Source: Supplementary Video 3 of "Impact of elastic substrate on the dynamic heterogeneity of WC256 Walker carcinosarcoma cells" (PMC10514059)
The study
The authors film the adherent subline of rat WC256 cells on fibronectin-coated glass or on 40 kPa elastic polyacrylamide gel. They sort cells by shape and movement, judged over several neighbouring frames: mesenchymal (mostly well spread, steady shape, directional), polygonal/bigonal (border extends in more than one direction, non-directional) and amoeboid (mostly poorly spread, unstable shape, small dynamic protrusions or blebs, directional).

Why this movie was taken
It follows example cells over time. Two brightfield fields, A and B, are side by side; arrows in the opening frame mark the cell to follow in each. Words under each panel are the authors' class for that cell. There is no fluorescent marker and no drug or other added stimulus. The legend does not say which substrate is shown. 10x objective, one frame every 90 s, clock in minutes:seconds, from 00:00 to 211:30. Recording began 1 h after seeding. Scale bar 50 µm.

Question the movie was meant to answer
How do the shape and movement of each marked cell behave over about 3.5 h, and does its class stay the same or not?

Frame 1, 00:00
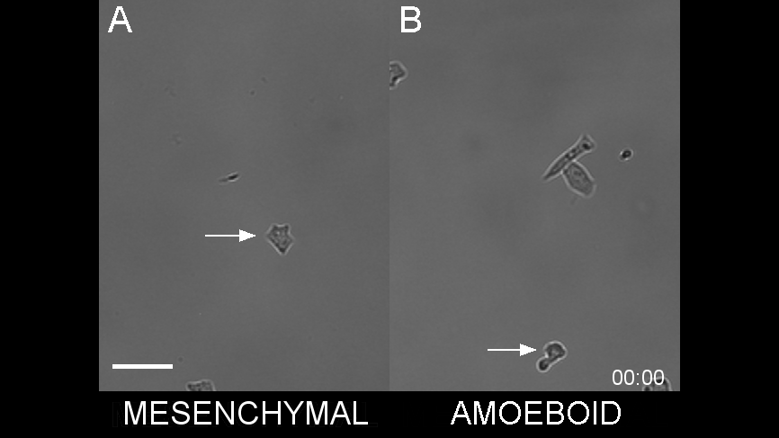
These are rat Walker carcinosarcoma cells, seeded an hour ago and crawling singly on a fibronectin-coated or elastic surface. In migrating cells generally, Arp2/3-driven actin polymerisation pushes out flat lamellipodia, integrins grip fibronectin, and myosin II contracts the cortex and retracts the rear. Strong adhesion and protrusion favour a spread mesenchymal form; weak adhesion with high cortical contractility favours a rounded, amoeboid one, in which pressure can also drive blebs. With no drug or stimulus added, the movie asks whether each marked cell keeps its mode or switches spontaneously.

At the start, the marked cell in A is flattened, about 20-25 µm across, with several pointed corners joined by straight or inward-curving edges, as expected if the cortex is under tension between a few adhesion sites. It has no clear front yet, so its mesenchymal label rests on later behaviour. The marked cell in B is compact and thick, its dark body and bright rim indicating poor spreading; a narrow neck separates the broader body from a rounded knob, which could be a uropod-like rear or a large bleb. In the same field, a spindle-shaped cell touches a flatter, angular one, so shapes already vary without any treatment. Direction and stability cannot be judged from one frame.

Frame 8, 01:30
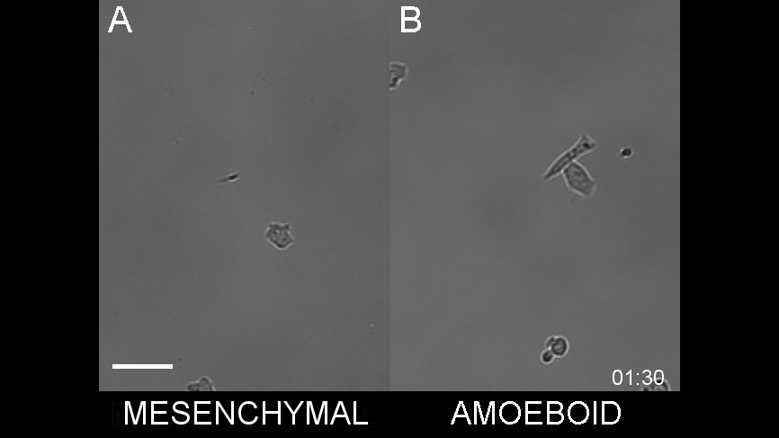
The amoeboid cell in B is remodelling its whole outline within 90 s: the broad body has rounded up, the neck has shortened, and a small new lobe sits beside it. The body shifts a few micrometres away from the knob while the knob is drawn in behind it. This favours the uropod-like rear over a bleb, though one interval cannot prove it. Myosin II contraction probably pulls the rear in against weak adhesions. The new lobe could be a bleb or a small actin-driven protrusion, which brightfield at this interval cannot separate.

The marked cell in A has withdrawn its longest pointed corner and become more compact, with short points along the opposite edge, while its centre has hardly moved. Probably one adhesion released under cortical tension, so it is reshaping without yet choosing a front. The spindle-shaped and angular pair in B barely changed, as expected of better-anchored cells.

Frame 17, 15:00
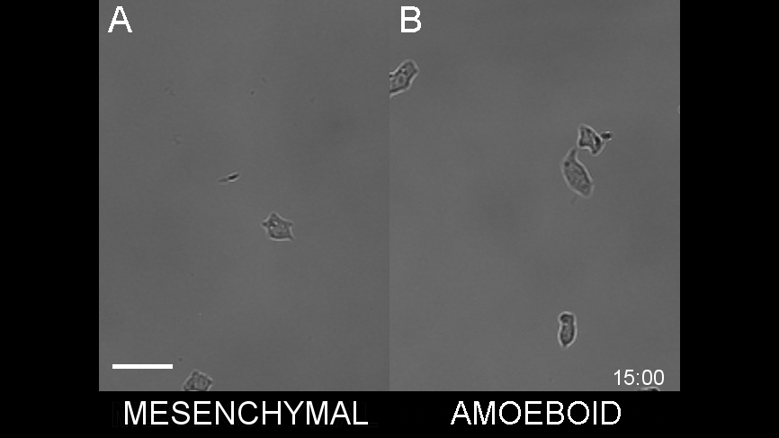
The amoeboid cell in B has turned its remodelling into directed movement, travelling nearly 20 µm away from its former knob in 13.5 min. The knob shrinks and is absorbed into the body by about 10:30. The cell then becomes a compact oval and, by 15:00, elongates with a lobed front and tapered rear. Absorption at the trailing side strengthens the uropod-like reading, probably reflecting myosin II contraction with weak adhesion; the front could be advancing by actin polymerisation or by pressure.

The marked cell in A has crept only about 7 µm, staying flat while its corners retract and re-form. Its adhesions probably turn over without full detachment, and it still has no clear front.

The spindle-shaped neighbour in B loses its tail abruptly between 10:30 and 12:00, then compacts while its angular partner stays spread. My earlier inference that both were better anchored holds poorly for the spindle: its tail probably detached and recoiled under stored tension.

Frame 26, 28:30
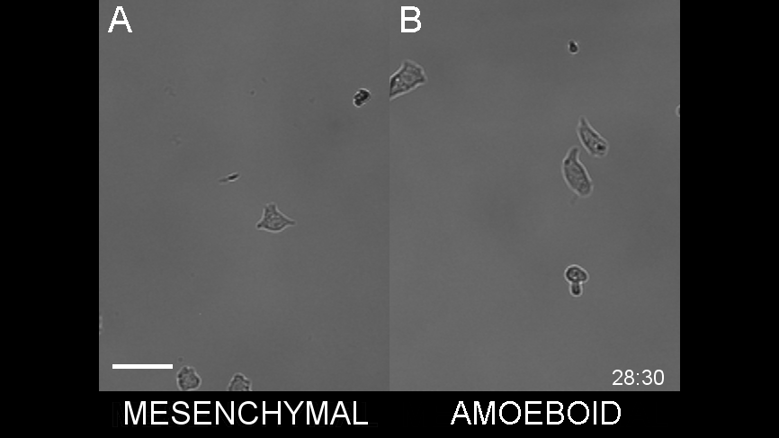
The amoeboid cell in B now speeds up once its rear lets go. Until 21:00 its body creeps only about 6 µm: the tapered tail stays nearly in place while the front swells into a lobe, with a waist between them by 21:00. By 24:00 the tail has rounded into a knob and jumped about 18 µm forward, and the cell then averages nearly 5 µm/min in its original direction. Its broad head and narrow rear have re-formed by 28:30. Tail adhesion probably limited speed until myosin II contraction released it, pushing cytoplasm forward; whether the lobes are blebs remains unresolved.

The marked cell in A moves only about 8 µm, remodelling from many corners into a tense, three-cornered shape. It stays well spread, but so far behaves more like the polygonal class than a directional mesenchymal cell.

The compacted former spindle in B re-elongates, so its collapse was reversible. The small body that leaves its edge by 18:00 was not shed by the cell: it already lay free beside the pair at the start, drifted in, touched the cell around 15:00 and drifted on.

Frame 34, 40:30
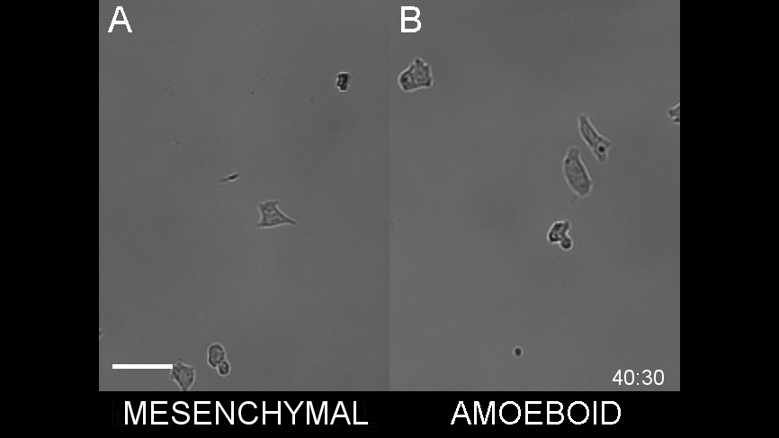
The amoeboid cell in B keeps its polarity while remodelling its front. It covers about 38 µm in 12 min, roughly 3 µm/min, and its knob trails without catching up in a single jump. Rear retraction now seems to keep pace with advance, probably because myosin II clears weak rear adhesions continuously. From 36:00 the head turns angular and then two-lobed as the path bends away from the spread pair.

In A, the marked cell's centre shifts only about 4 µm. One long corner stays put, while the opposite side broadens until the cell is four-cornered: shape is unstable but grip is maintained.

Another cell in A, at the field edge, becomes head-and-knob shaped and travels roughly 25 µm, so this form is not confined to B. The spread cell nearest A in field B thins its tail, then loses it between 39:00 and 40:30 and compacts, another probable adhesion release. Small loose bodies drift the same way as both knobbed cells, so weak flow may contribute.

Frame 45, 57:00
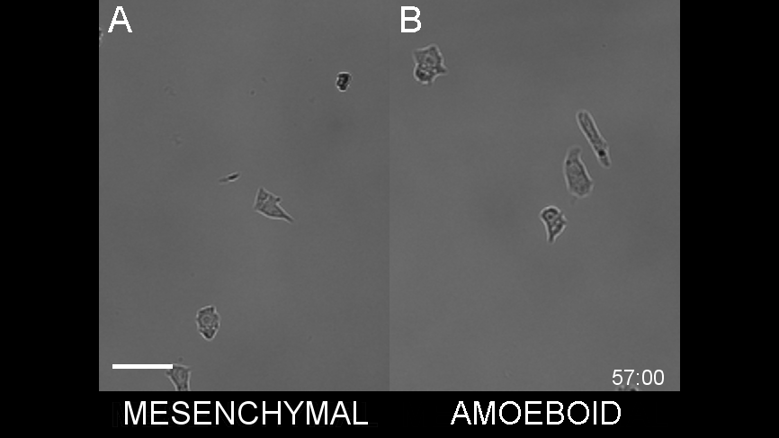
The amoeboid cell in B temporarily loses its polarity and nearly stalls, then rebuilds a front and rear. It absorbs its knob by about 46:30 and turns blocky, and the authors call it undefined from 42:00 to 49:30. By 51:00 it is amoeboid again, with a broad head and a tapering tail. It gains only 10-12 µm in 16.5 min, and from 49:30 its tail tip hardly moves while the body stretches ahead, so rear adhesion is probably limiting speed again. A loose body drifts past at roughly 11 µm/min during this stall, so flow alone does not set the cell's pace, which weakens my earlier suggestion.

The marked cell in A narrows, then spreads a broad front opposite its long tail, advancing about 8 µm away from it. That steadier axis now fits the mesenchymal label better.

The other knobbed cell in A travels about 37 µm. Its head flattens and broadens while the knob shrinks to a small dark cap that still trails at the rear, so it spreads more without losing its polarity.

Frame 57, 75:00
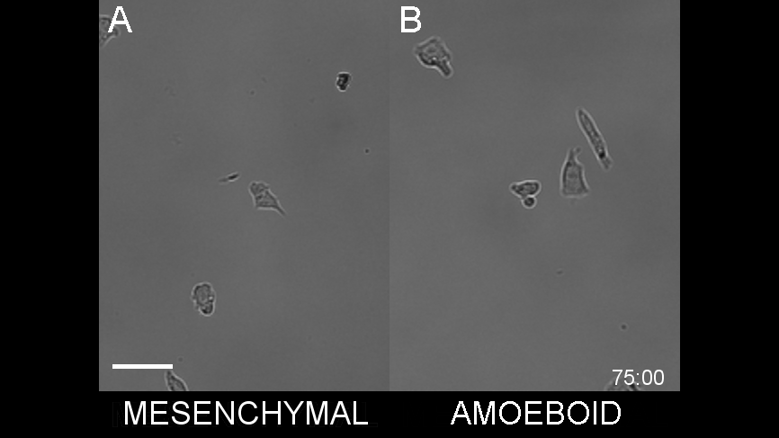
The amoeboid cell in B behaves as a tug-of-war between competing protrusions until one wins. From 57:00 to 69:00 its tail tip stays within about 1 µm while the front splits into two arms, giving a three-pronged outline that looks polygonal although the label stays amoeboid. One arm swells into a round lobe, while the other arm and the tail thin to points, probably as contraction drives cytoplasm into the lobe. Between 69:00 and 72:00 both points retract and the rear jumps nearly 20 µm. The cell then advances at about 5 µm/min, regaining a broad head and round rear knob by 75:00. This repeat of the earlier stall and release supports rear adhesion limiting its speed; the lobe could be a bleb or actin-driven.

The marked cell in A advances another 8 µm or so along the same axis, its tail following at a similar pace. Protrusion and retraction now seem coupled, which strengthens the mesenchymal label.

In B, the upper spread cell gathers its corners into one thick tail, apparently polarising too.

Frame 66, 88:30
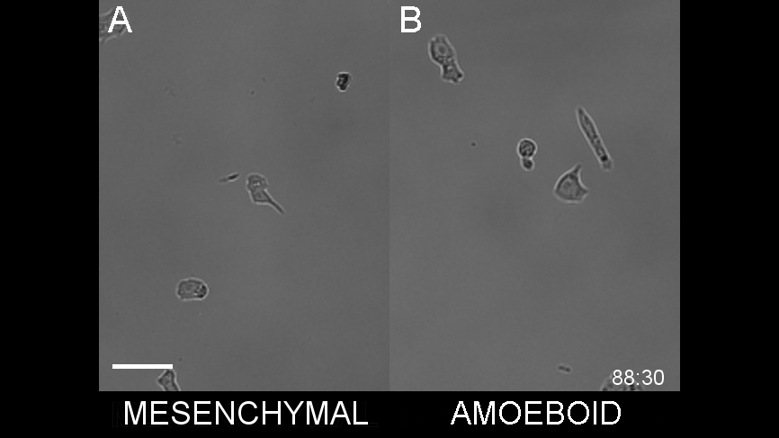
The amoeboid cell in B keeps its head-and-knob polarity but loses its place once. It advances about 20 µm by 79:30, then by 81:00 head and knob together are nearly 20 µm back toward where they came from. It regains this by 84:00, for a net gain of about 32 µm. The spread neighbours stay put and loose bodies drift the other way, so neither stage shift nor that drift explains the setback. Adhesion probably failed transiently, perhaps with recoil on an unseen tether; weak grip permits speed but makes progress insecure.

The marked cell in A advances its front about 6 µm, but its tail tip moves only about 2 µm, so the tail stretches thin. Protrusion and retraction are less coupled than I suggested, although the axis holds.

In B, the angular cell withdraws its tail by roughly 14 µm and rounds its opposite edge into a broad front. The upper cell's thick "tail" instead extends and flares, so it may be a leading protrusion.

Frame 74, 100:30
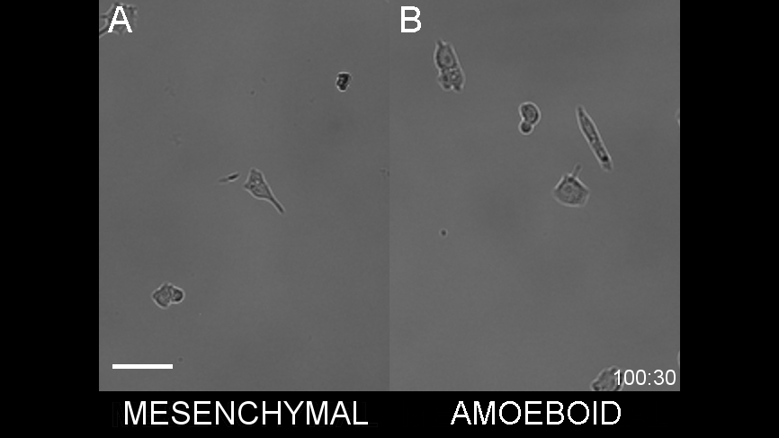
The amoeboid cell in B is now migrating without the stalls and setback seen earlier. It advances about 30 µm in 12 min, roughly 2.5 µm/min, with its knob following at nearly the same pace. The neck shortens and the head broadens and leans to one side by 99:00, so the front is remodelled while the rear keeps its identity. Probably myosin II contraction clears weak rear adhesions as quickly as the front advances.

The marked cell in A shows the opposite limit. Its tail tip stays fixed while the front gains only about 4 µm and narrows, drawing the body into a smooth wedge. Polarity and shape are steady, as its label implies, but rear grip probably restrains travel.

The angular cell in B likewise stretches its fixed tail into a thin strand as its body creeps away. The upper cell extends its flared end, then draws up its rear, supporting the leading-protrusion reading. In A, a compact cell travels about 20 µm and forms a rear knob, showing that this shape recurs without stimulus.

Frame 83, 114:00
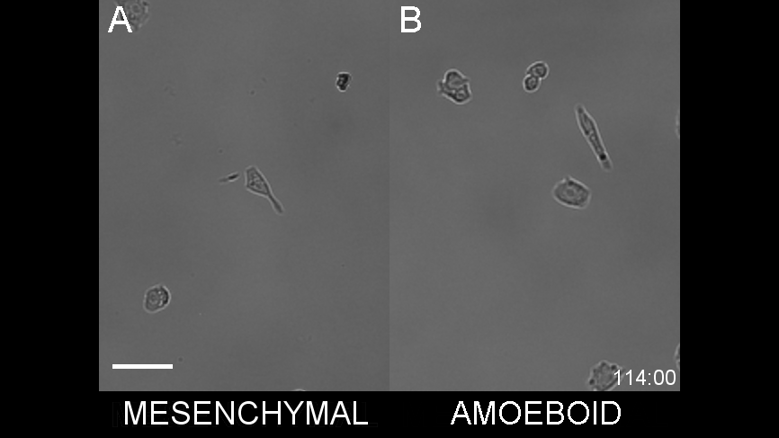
The amoeboid cell in B keeps its direction while its pace varies. It covers about 36 µm in 13.5 min, fastest at about 4 µm/min from 102:00 to 108:00, and the path then bends slightly. By 114:00 its knob is nearly as large as its head, across a narrow waist. Probably the cortex constricts there as cytoplasm redistributes; brightfield cannot exclude early cell division, but this shape has recurred without separating.

The marked cell in A hardly advances, keeping a broad front and fixed tail. Its shape is clearly mesenchymal, but its directional movement is weak here.

The angular cell in B withdraws its thin strand, mostly by 105:00, yet its body stays put. Tail release alone therefore does not produce a jump; the body is probably held by other adhesions. By contrast, B's upper cell, elongated behind its flared leading end, keeps a thin rear point stretched until 108:00, then retracts it by nearly 20 µm within 3 min and collapses into a compact, lobed shape. A cell at B's lower edge develops several rounded bumps, possibly blebs.

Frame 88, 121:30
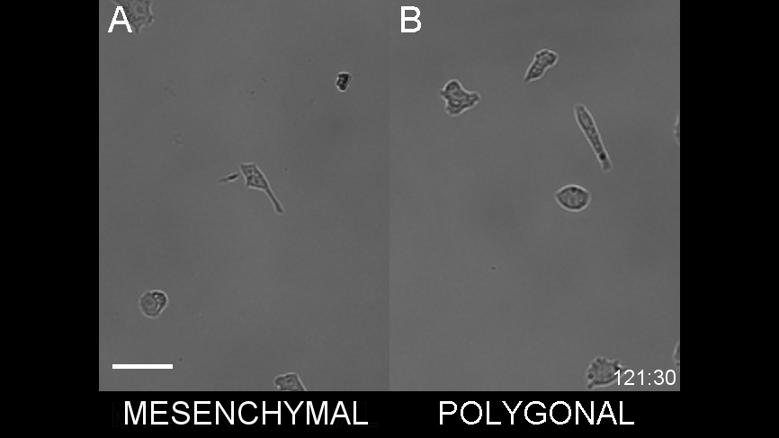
The amoeboid cell in B is probably switching from fast, knob-trailing travel to a more anchored state. Its head gains about 10 µm by 117:00-118:30, then slows sharply. From 118:30 the waist opens and the rear knob is drawn out into a tapered tail whose tip barely moves. Head and knob rejoin as one body, which argues against the cell division I had left open. The authors' label goes from amoeboid to undefined at 118:30, then polygonal by 121:30. With no added stimulus, renewed rear adhesion opposing the front is a plausible cause; its outline is still simply elongated, so the class must rest on neighbouring frames.

The marked cell in A stays mesenchymal: its tail tip is fixed while its front creeps a few micrometres, its edge widens between two corners and the tail thins.

In B, the compact, lobed cell spreads into three arms, while the angular cell rounds into a lemon shape with two points, probably as corner adhesions release.

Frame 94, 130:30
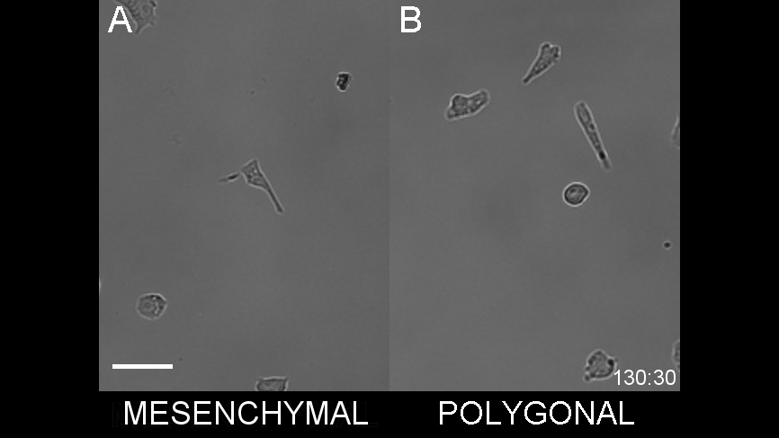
The marked cell in B is now limited by anchorage: its pointed tail tip stays within about 2 µm while its front gains only about 6 µm in 9 min, so the cell lengthens instead of jumping. Late on, around 129:00-130:30, the front splits into two lobes on either side of a notch. Competing protrusions above a held tail fit the polygonal label, and support renewed rear grip as the brake.

The angular cell in B, lemon-shaped before, loses both points by 124:30, then shrinks from about 28 to 20 µm and gains a bright rim, almost without travelling. Its corner adhesions probably released as the cortex contracted. Mitotic rounding is also possible, but no division is visible. The three-armed cell becomes four-cornered, then by 130:30 gathers into one elongated axis, whereas the long tapered cell hardly changes.

The marked cell in A keeps its tail fixed; one front corner withdraws as another extends a few micrometres, reshaping the front without losing polarity.

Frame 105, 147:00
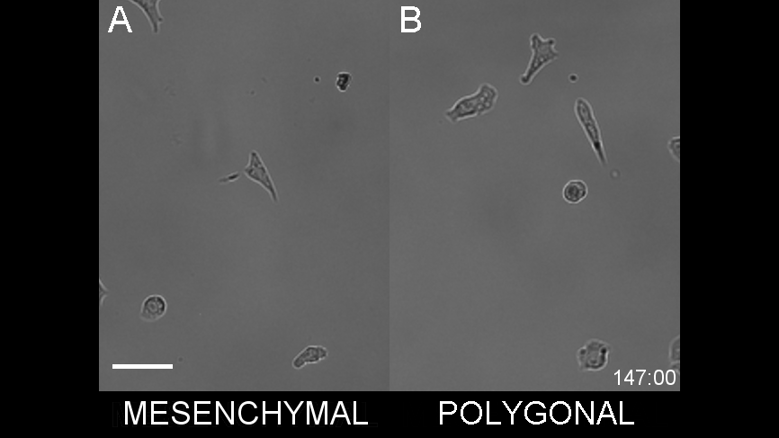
The marked cell in A now releases its rear grip in steps instead of only stretching against it. Its tail tip, fixed through recent notes, comes forward about 10-12 µm, fastest between 138:00 and 141:00, while the front advances only about 6-8 µm and narrows to a wedge. The shortening body suggests tail adhesions let go under myosin II tension, with no jump because the front still holds. Direction and polarity persist, as its mesenchymal label implies.

The marked cell in B stays polygonal: its tail tip hardly moves, while its notched front spreads into several pointed corners, so competing protrusions persist above a held rear.

The former angular cell in B stays round for the whole interval without respreading, and by 147:00 a paler crescent shows along one side. Prolonged rounding with this first asymmetry favours mitosis over simple detachment, though no second body is separate yet. The lobed cell at B's lower edge withdraws its spikes and rounds up. In A, a flat cell at the lower edge narrows from 138:00, then becomes compact and lobed, travelling about 25 µm between 141:00 and 147:00: another switch toward an amoeboid-like form without stimulus.

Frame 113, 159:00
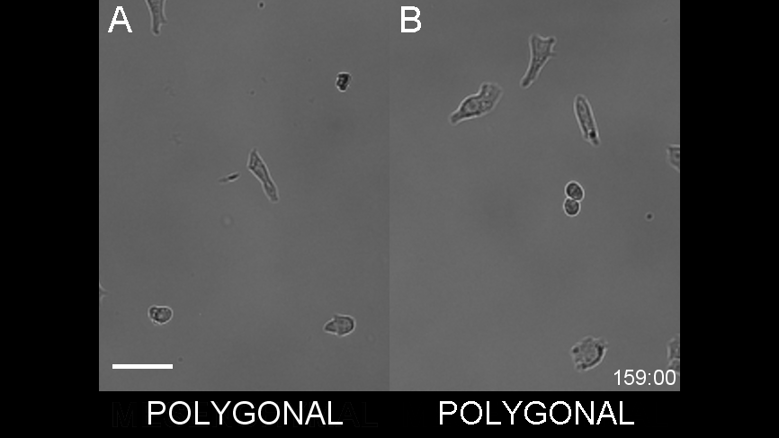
The rounded, formerly angular cell in B has divided, settling the question I left open: its shrinkage and bright rim were mitotic rounding, not adhesion failure alone. At 148:30 a boundary already sets off a paler cap from the darker body, by 150:00 the two overlap as distinct bodies, and by 154:30 a deep cleft parts them. The pair turns about its contact until 159:00 without respreading. In animal cells generally, myosin II stiffens the mitotic cortex and its contractile ring cleaves the cell; partial loss of adhesion can also round an interphase cell (PMC10165398), but that would not give two bodies.

The marked cell in A changes class at 150:00, from mesenchymal to polygonal. Its centre hardly moves while the pointed rear fills into a blunt second end, separated by a waist from about 157:30. The front-rear difference has weakened, probably because protrusion now competes at both ends. The marked cell in B stays polygonal and nearly in place.

The long tapered cell in B retracts its tail about 18 µm between 148:30 and 150:00 while its front stays put, so front adhesion persists. The lower cell in A travels roughly 35 µm, transiently knobbed, while the cell at A's lower left becomes a compact sphere by 153:00 and then pinches into two unequal lobes for a few minutes.

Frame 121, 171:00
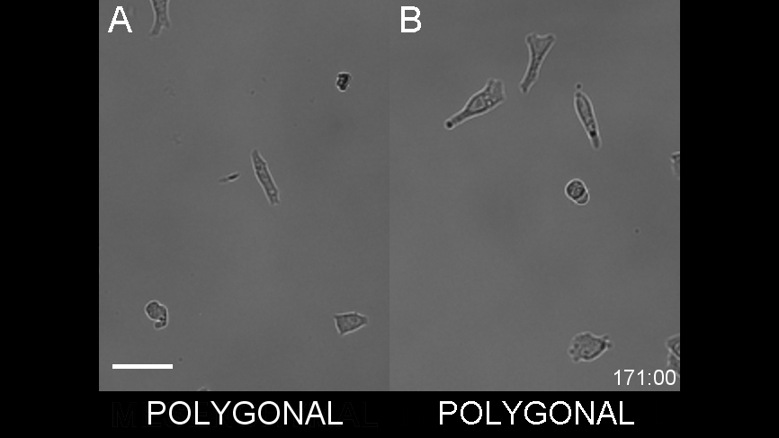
The marked cell in A is becoming a non-polar bar: its waist fills in by about 165:00, both ends stay blunt, and it hardly travels. Without a dominant front, its protrusive and contractile forces probably balance end to end, consistent with the polygonal label.

In B, the two broad-fronted cells, which include the polygonal one, keep their fronts in place while their tails lengthen by roughly 5 µm. This is stretching between anchored ends, not migration. A loose body drifting past the nearby spindle probably explains the knob at its tip.

The daughters in B increasingly overlap after 163:30, with both outlines still visible. They are probably rolling one over the other, still weakly attached and not respreading. The cell at B's lower edge stays in place while its bumps change; one round bump appears by 163:30 and is gone by 165:00, fitting a short-lived bleb driven by cortical pressure.

In A's lower part, one cell goes from rounded to arched to head-and-tail, while another flattens into an angular wedge, so shape changes run in both directions without stimulus.

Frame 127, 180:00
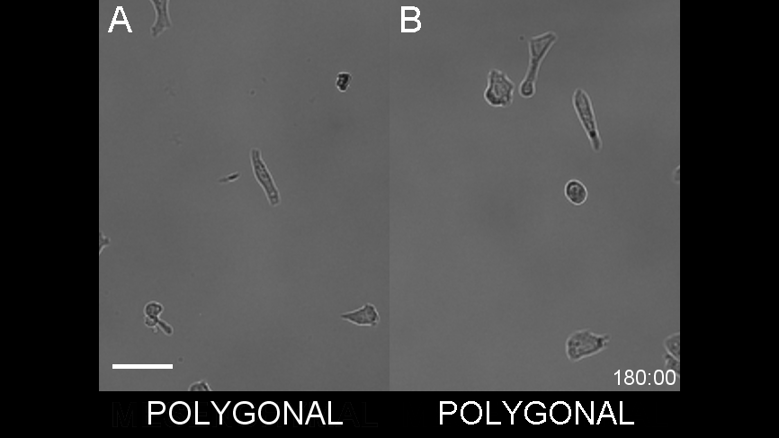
Built-up tension is released in the left of B's two broad-fronted cells. Its long tail recoils by roughly 25 µm between 172:30 and 175:30, and the cell becomes a compact, many-cornered body while its front edge advances only a few micrometres. Rear adhesions probably failed under myosin II pull while the front held. The other broad-fronted cell keeps its flared end, but its tail swells into a round knob from 177:00 and the shaft above thins. This is probably cytoplasm squeezed toward a still-held tip. The label in B stays polygonal.

The daughters in B come to share one outline by 178:30. One daughter's exposed crescent narrows step by step while its sister stays round, as expected if one slides beneath the other; a late regression of the cleavage furrow is less likely but would look similar at the end.

The marked cell in A remains a stationary bar. In A's lower part, the wedge-shaped cell passes through a four-cornered form, then broadens at its formerly narrow end and advances it about 10 µm, reversing its taper. The cell at A's lower left rounds and throws out a stalked knob that swings around it from 174:00. By 180:00 a finger-like arm and a second small body emerge at the same point on its edge, as if pressure were driving cytoplasm through a constriction.

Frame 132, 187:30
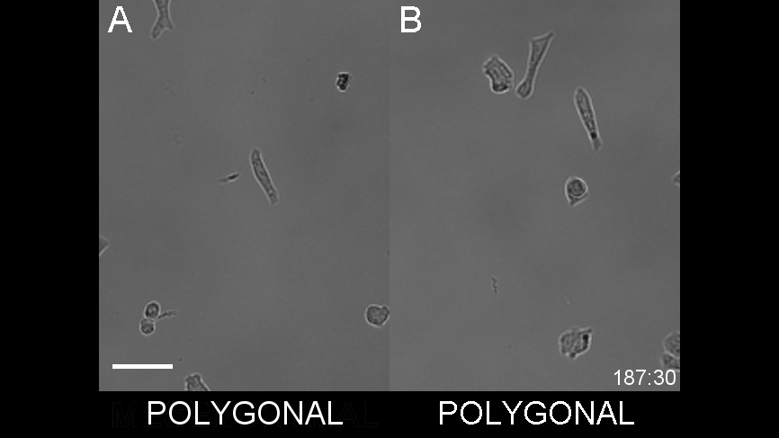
Rear release again converts a tapered cell into a compact one. The wedge-shaped cell in A's lower part draws in its pointed end by about 9 µm in the first 90 s, is nearly round by 183:00, then shifts toward the field edge. The wedge low in B withdraws its narrow end by 181:30, but then puts out many small, changing corners with only about 10 µm of drift. So tail failure does not by itself give direction; B's wedge probably lacks a dominant front.

The rounded cell at A's lower left becomes two bodies. The small body at its base spreads and blebs at 181:30, and by 187:30 is a nearly round neighbour of almost the same size, about 15 µm against 16 µm, joined at a narrow waist from which a thin arm of about 20 µm still projects. Together they cover more area than the single sphere did, as B's pair did when it divided. This is probably a second division, accompanied by vigorous blebbing; without a nuclear label, cytoplasm squeezed into a large lobe is not excluded.

Among B's broad-fronted cells, the recoiled one moves about 10 µm while staying many-cornered. The neighbour's knob blends back into a thicker shaft. B's rounded pair grows a thin skirt on one side from 186:00, pointed by 187:30, probably the lower daughter starting to respread beneath its sister.

